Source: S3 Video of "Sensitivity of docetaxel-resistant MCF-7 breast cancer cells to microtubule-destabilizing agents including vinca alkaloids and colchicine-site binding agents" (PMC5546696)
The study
The authors compare two human MCF-7 breast cancer cell lines, one selected for resistance to docetaxel (MCF-7TXT) and a non-resistant control grown to the same passage number without drug (MCF-7CC). They test how each line responds to several drugs that bind tubulin.

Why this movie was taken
It is one of six live recordings (three drugs, two cell lines) following microtubules soon after drug addition. It shows the non-resistant MCF-7CC cells in vinorelbine, a vinca alkaloid, at 10 µM (caption and text; a figure legend says 2 µM). Green is GFP-tagged α-tubulin, delivered about 24 h earlier by a transient method. Blue is not explained for this movie; it is probably the DNA dye Hoechst 33342 used in the paper's other live imaging. Single panel, deconvolved wide-field type images. Recording began about 5 min after drug addition and ran for up to 2 h, stated as one image every 3 min, although the file has about 121 distinct frames. No clock is printed. The scale bar is labelled 15, presumably µm.

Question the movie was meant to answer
Does the distribution or form of GFP-tubulin change in non-resistant cells during vinorelbine treatment, and if so, how and when?

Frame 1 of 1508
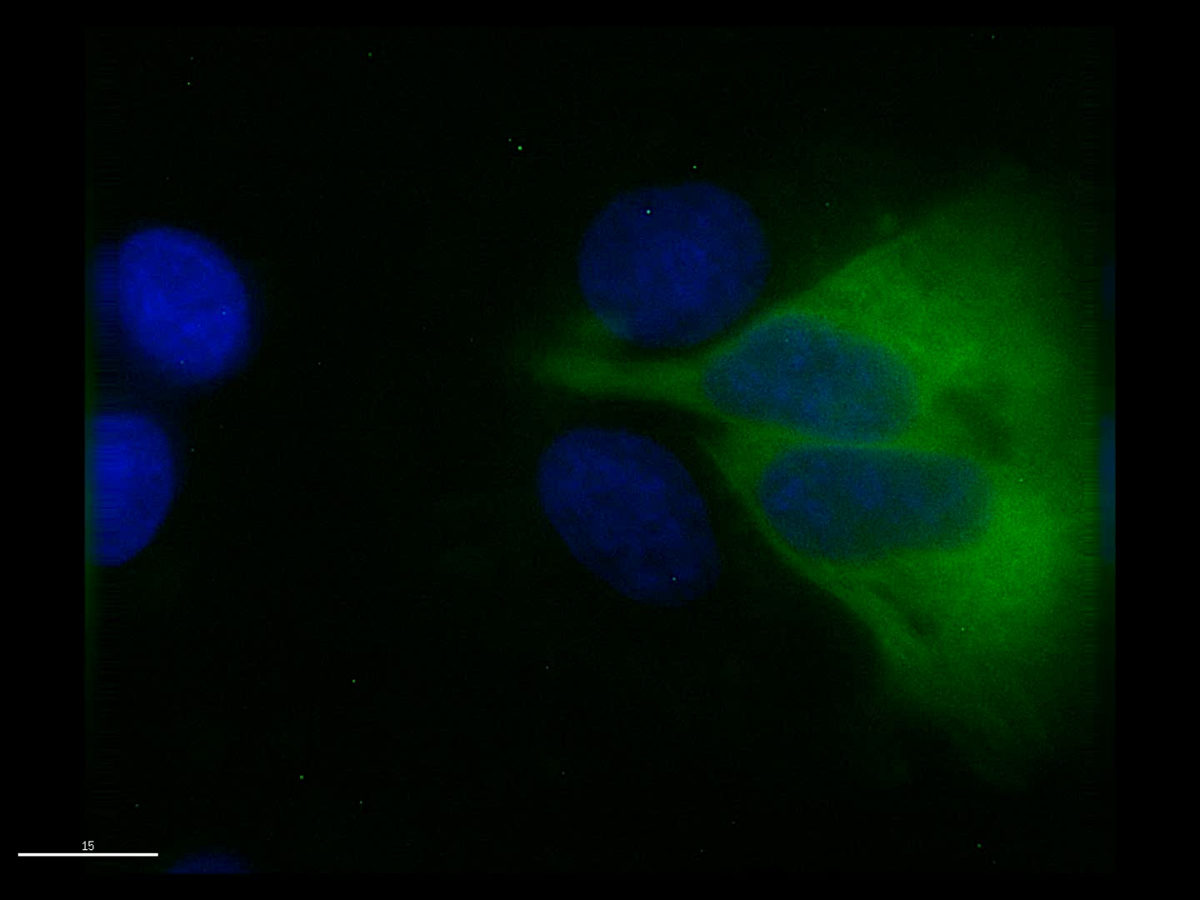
These MCF-7CC cells normally maintain a microtubule network built from α/β-tubulin dimers, with growing and shrinking ends exchanging subunits with a soluble pool. In interphase the network supports cell shape, organelle positioning and transport. GFP-α-tubulin reports both polymer and free dimer, so filaments should look like threads and dimers like haze. Vinorelbine binds β-tubulin at the interface between dimers. From other work, vinca alkaloids at micromolar doses strip microtubules down and can pack tubulin into spiral aggregates or paracrystals; the movie tests whether, and when, that happens here.

Only one cell with two nuclei, or two tightly apposed cells, expresses the reporter strongly; neighbours show only nuclei, as expected from transient delivery. All nuclei are smooth and rounded or oval with mottled, uncondensed chromatin, so these cells are in interphase with no sign of mitosis or death. Tubulin fills the cytoplasm as a mostly even haze, weaker over the nuclei, which normally exclude dimers, and a tapering process remains extended. A few faint, roughly parallel lines still fan into the thin lamella at the lower margin; these are probably the last resolvable microtubules or bundles, though fine membrane folds could look similar. I see no dense array and no aggregates. The same reporter resolves dense filament arrays in MCF-7CC cells in this study's colchicine and docetaxel movies, so after about 5 min in vinorelbine much of the polymer has probably already gone, although out-of-focus light could hide some and no pre-drug frame is available to decide.

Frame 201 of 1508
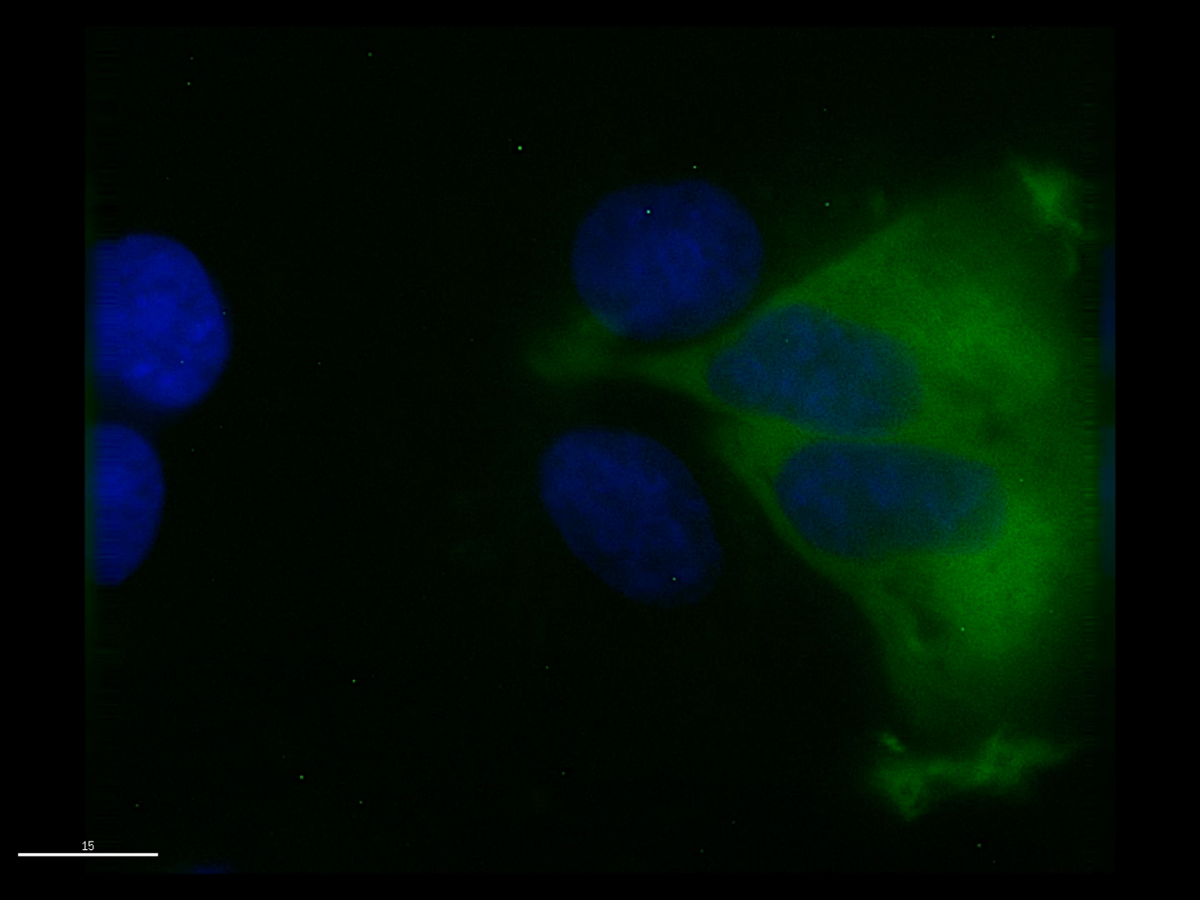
The reporter-expressing cell appears to lose its last resolvable microtubules early in this interval. The faint parallel lines in the lower lamella persist for about five recorded images, then vanish by the sixth or seventh, before frame 100, as the lamella itself pulls back; what remains is even haze. Depolymerization by vinorelbine is the likely cause, though bending or folding of the retracting lamella could also erase the lines.

As they go, the cell remodels that edge: irregular, GFP-tubulin-bright folds spread along the lower margin, then appear at the upper corner, changing shape throughout. They look like membrane ruffles, where folded, thicker cytoplasm would concentrate the tubulin signal; aggregates should not shift so freely. In other breast cancer cells, losing microtubules releases the Rho activator GEF-H1 and raises actomyosin contractility (PMC7399486), so the drug may be altering the actin cortex here; spontaneous ruffling is also possible, and actin is unlabelled. By the end a slender fleck about 2 µm long has separated from the lower folds, perhaps a fold remnant or an early aggregate.

The tapering process is thinner and dimmer near the body, its tip blunter, suggesting weakened support or retraction. All nuclei stay in interphase; those of the distant neighbours shift and turn slightly. No paracrystal is clear yet.

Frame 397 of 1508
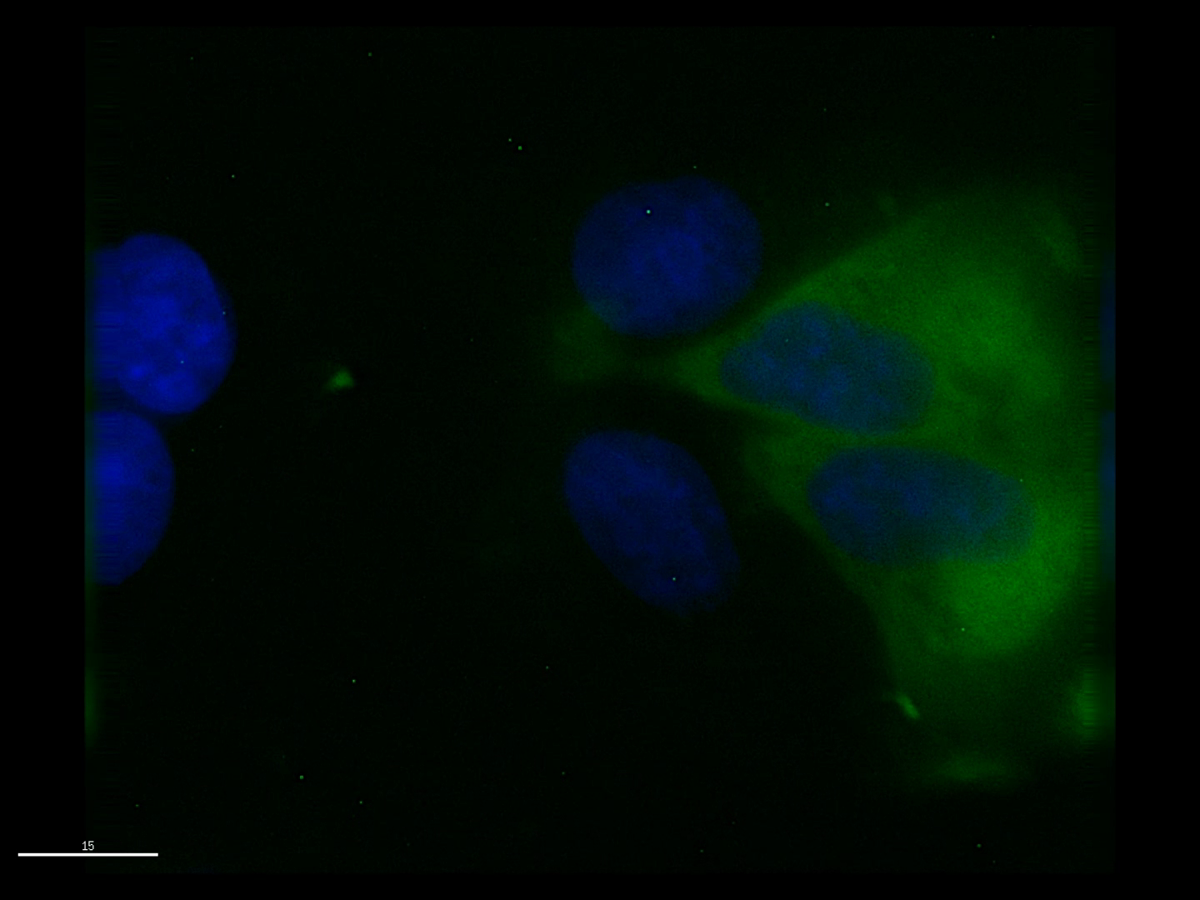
The edge folds prove transient, which strengthens the case for ruffles over tubulin aggregates. The upper-corner fold subsides first, while the lower one breaks into two patches that shift along the margin and flatten into a thin, faint band. Stable aggregates should not disperse like this, whereas actin-driven ruffles fold and collapse this way. The slender fleck above them behaves differently: it thins and dims until about two-thirds through the interval, then brightens steadily and reaches about 2.5-3 µm, moving roughly 4 µm toward the cell body while holding its tilt. It could be a retraction fibre or persistent fold, but renewed brightening as the folds fade fits an early tubulin aggregate, if it is the same body throughout.

The reporter-positive cytoplasm is also pulling in: the nuclei move away from the process, the lower by about 3 µm and the upper by about 1.5 µm, and the process neck thins until it barely joins the body. GFP-tubulin haze stands out more sharply beside the lower nucleus, probably where the cell is thicker. Cortical contraction with weakened microtubule support would explain this, but the reporter-negative lower neighbour moves about 2 µm the same way, so shared migration or cell-cell pulling may contribute. A notch opening between the nuclei favours two apposed cells. No filament network reappears, and all nuclei remain interphase.

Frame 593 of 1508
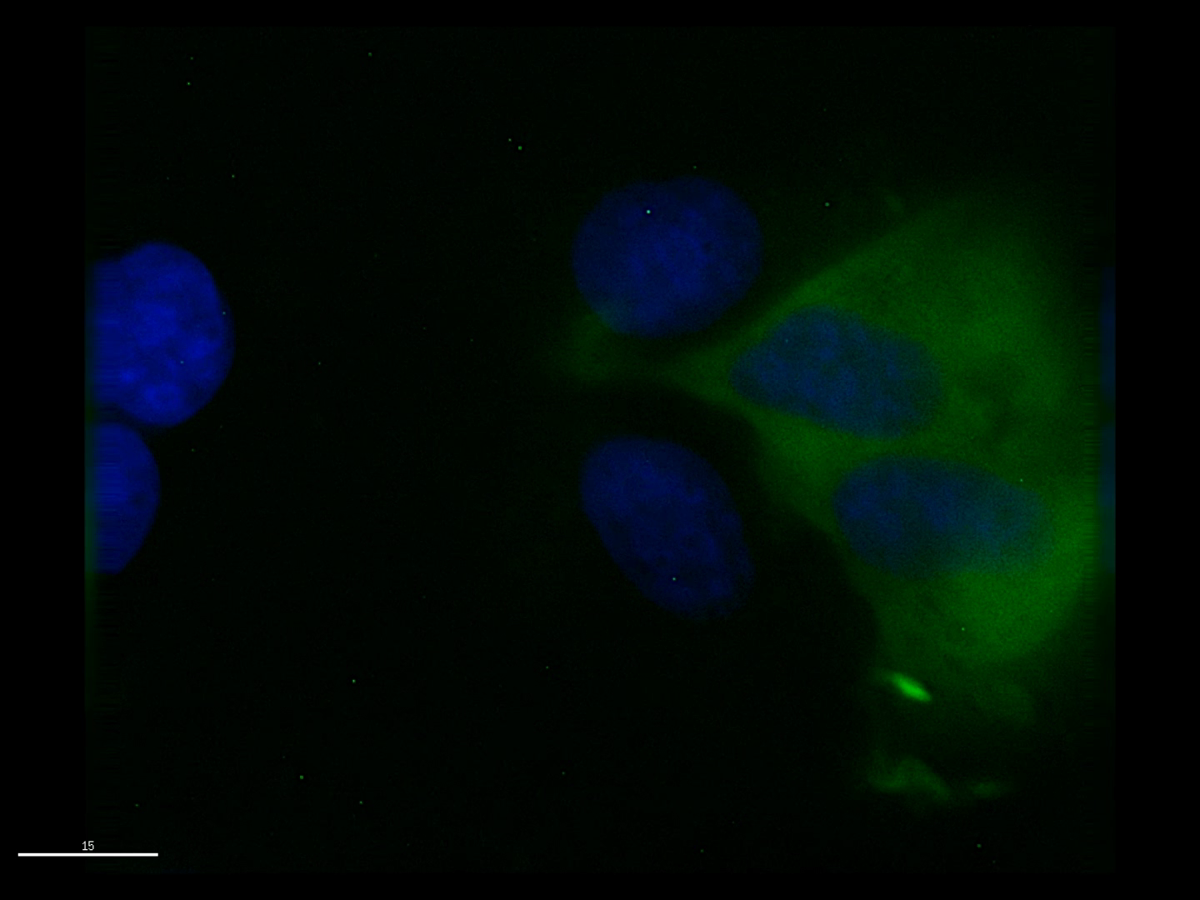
The reporter-positive cell is probably concentrating tubulin into an aggregate at its lower margin. The rod-like spot brightens steadily throughout, lengthens by about 1 µm to about 4 µm and becomes spindle-shaped, turning slightly as the cell edge shifts. Vinca drugs can link dimers into spirals that pack side by side, so an early paracrystal could grow this way by recruiting dimers from the surrounding pool. A retraction fibre or tightening membrane fold remains possible, since there is only one, at a moving edge. The cytoplasmic haze falls by roughly an eighth, but it was falling at least as fast before the rod brightened, so bleaching probably accounts for most of that.

The nearby folds behave differently: the old patches fade, the margin is quiet for a time, then new ragged folds appear late beyond the rod. Late in the interval a faint GFP-tubulin band also crosses the lower reporter-positive nucleus for about four images and then disappears. No matching band shows in the DNA, so it is probably a cytoplasmic or membrane fold over the nucleus, not a lasting filament bundle.

Both reporter-positive nuclei keep moving away from the process, the lower one farther, about 2 µm. The reporter-negative lower neighbour moves similarly while the upper one stays put, so local migration or cell-cell pulling may contribute, not only contraction. Chromatin remains interphase, and no filament network returns.

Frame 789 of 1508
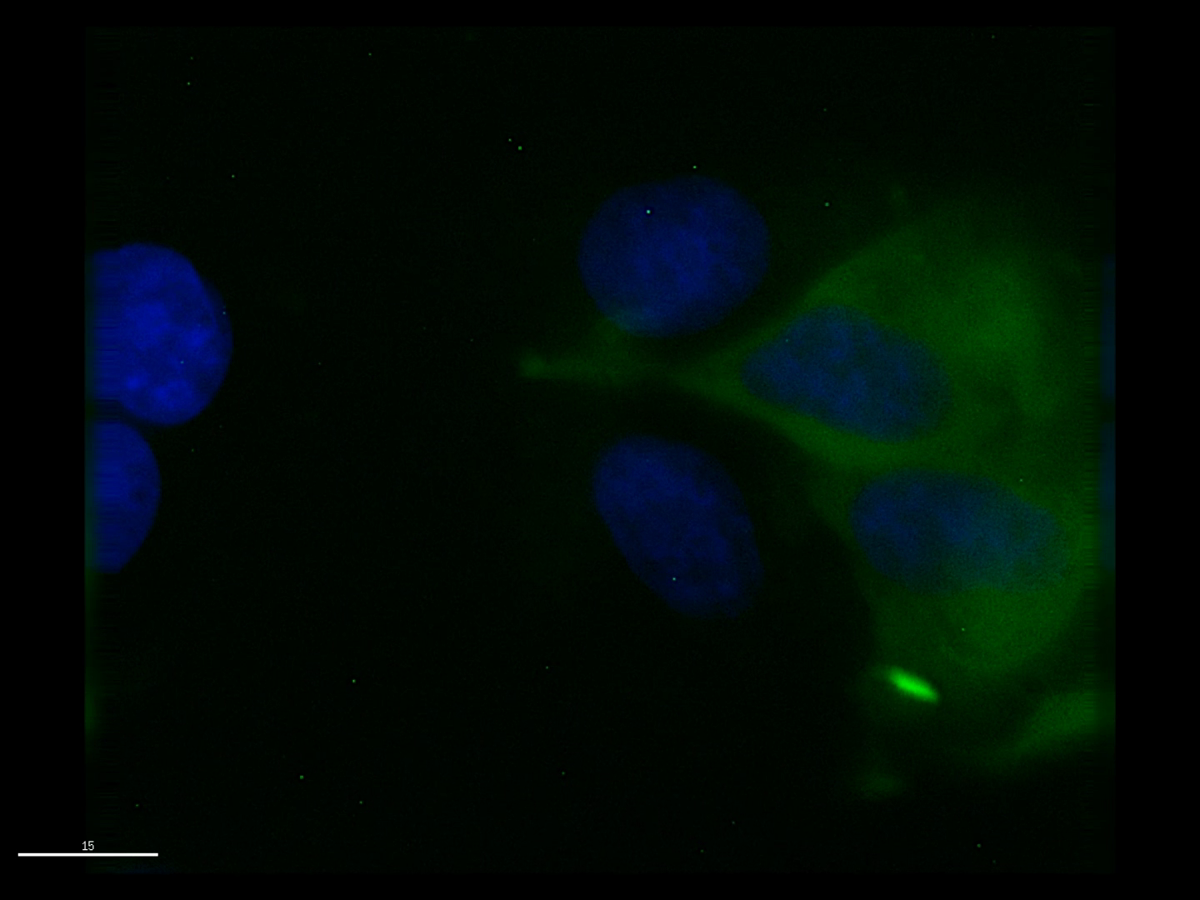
The tubulin aggregate hypothesis gains support because the rod keeps growing while the neighbouring edge turns over. It brightens further, thickens and lengthens by about 1 µm, holding its place and tilt, whereas the fold below it swells, then travels some 15 µm along the margin, as an actin-driven ruffle could. A paracrystal adding vinorelbine-linked dimers would grow slowly like this; a membrane fold now seems less likely. The cytoplasmic haze dims, especially beside the lower nucleus. Some tubulin may be moving into the rod, but bleaching, or thinning as the cell spreads, could explain it too.

The process is not simply retracting, as I suggested earlier: it gradually lengthens by about 4 µm into a narrow strand with a small bright tip, and its neck is clearer again. Protrusion, or stretching as the body moves away, could do this without many microtubules. The lower reporter-positive nucleus shifts another 2 µm, the upper about 1 µm. Chromatin stays interphase, and no filament network is resolved.

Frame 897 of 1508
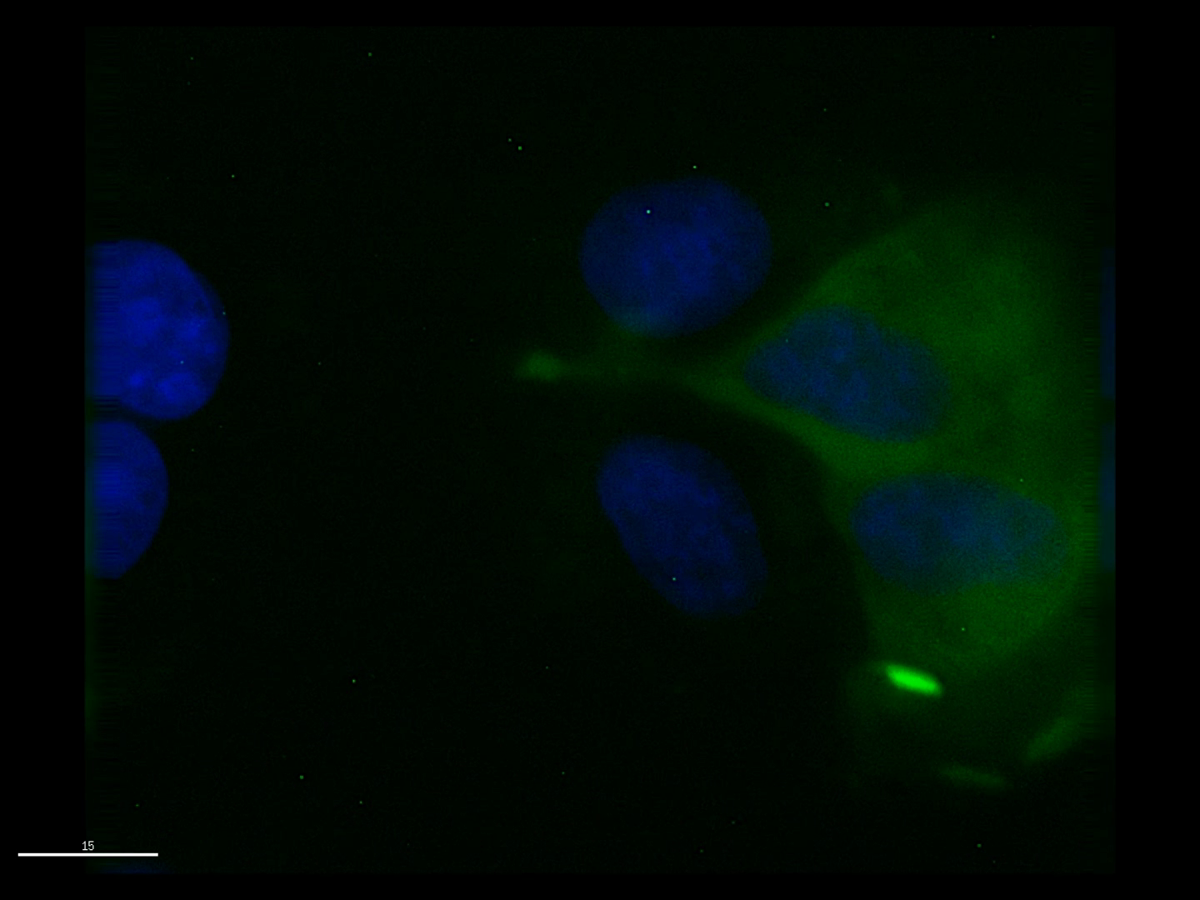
The tubulin rod keeps growing at least as fast as before: it gains nearly 1 µm in about half as many recorded images as the previous interval took to add slightly more. It reaches about 6 µm, becomes thicker and tilts slightly flatter; its even brightness cannot be compared, because it now reaches the display ceiling. Steady addition of vinorelbine-linked dimers to one existing paracrystal would explain this, and the absence of a second one suggests that starting a crystal is harder than extending it. Dim cytoplasm surrounds the rod and new folds lie roughly 10 µm beyond it, so it probably sits inside a thin lamella rather than at the true cell edge, which further weakens the membrane-fold reading.

The edge still turns over. The large fold fades in the first half of the interval, then a new one forms nearby and a smaller one follows along the lower margin, so ruffling persists without a visible microtubule array.

The process tip swells into a rounded bulb while the strand behind it thins, perhaps as cytoplasm collects there. Both reporter-positive nuclei barely move, so their earlier drift has nearly paused; chromatin stays interphase.

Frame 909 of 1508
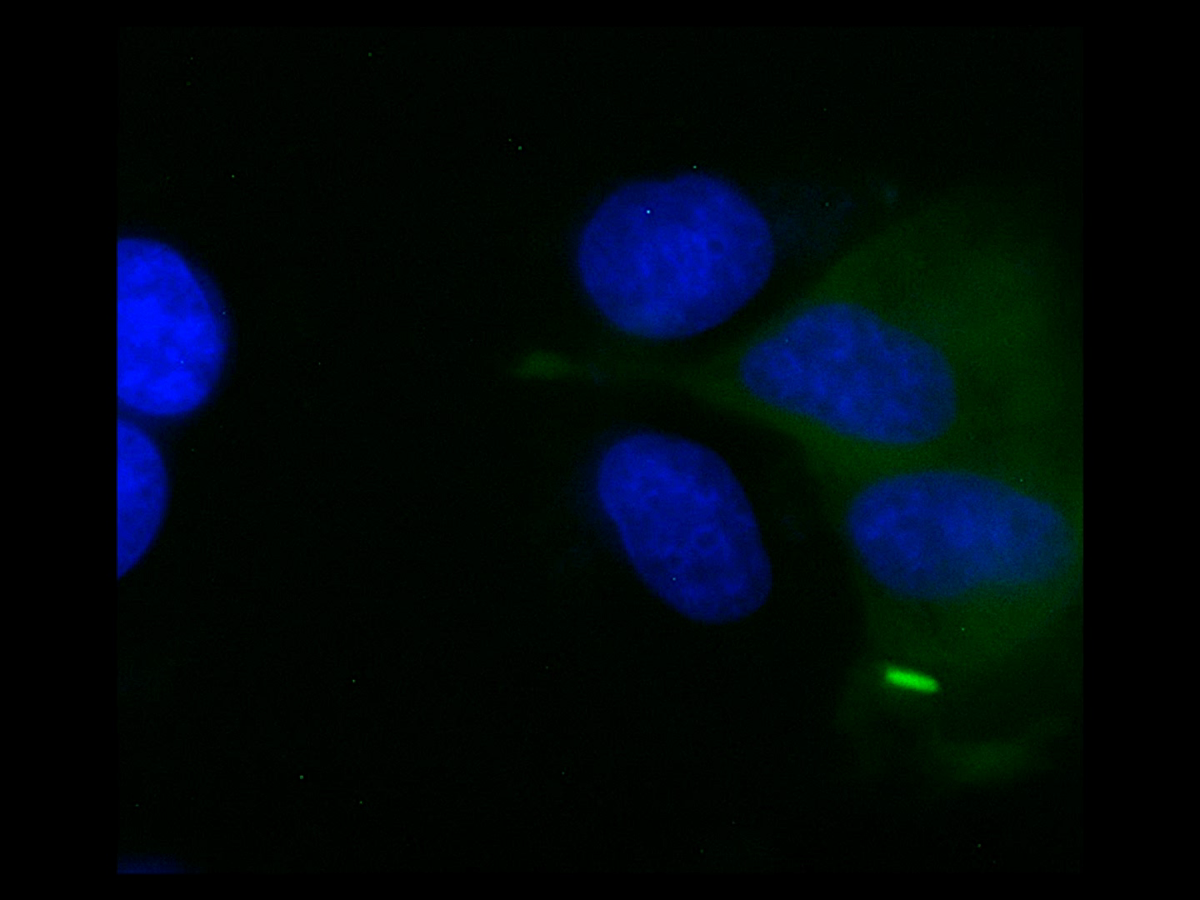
The cells probably did little here, because the recording appears to restart rather than continue. From one image to the next, nuclear DNA signal roughly doubles in every cell, including those without the reporter, GFP-tubulin haze falls throughout the expressing cell, the image borders narrow and the scale bar is lost. These are new acquisition settings, so the change should not be read as chromatin condensation or sudden consumption of free tubulin. The gap is unknown but probably short, since the rod, nuclei and process are almost where they were.

The rod stays in place with nearly the same length, only slightly thinner and flatter, which cannot be taken as disassembly across this break. A compact, tubulin-dense body such as a paracrystal would stand out this way while diffuse dimers fade. The two folds beyond it give way to one broad, faint patch, through ruffle turnover during the gap, blur or both.

The sharper nuclei show mottled chromatin with smooth outlines and dark pockets, probably nucleoli, confirming interphase. Even with less haze, no filament network emerges, modestly supporting extensive microtubule loss.

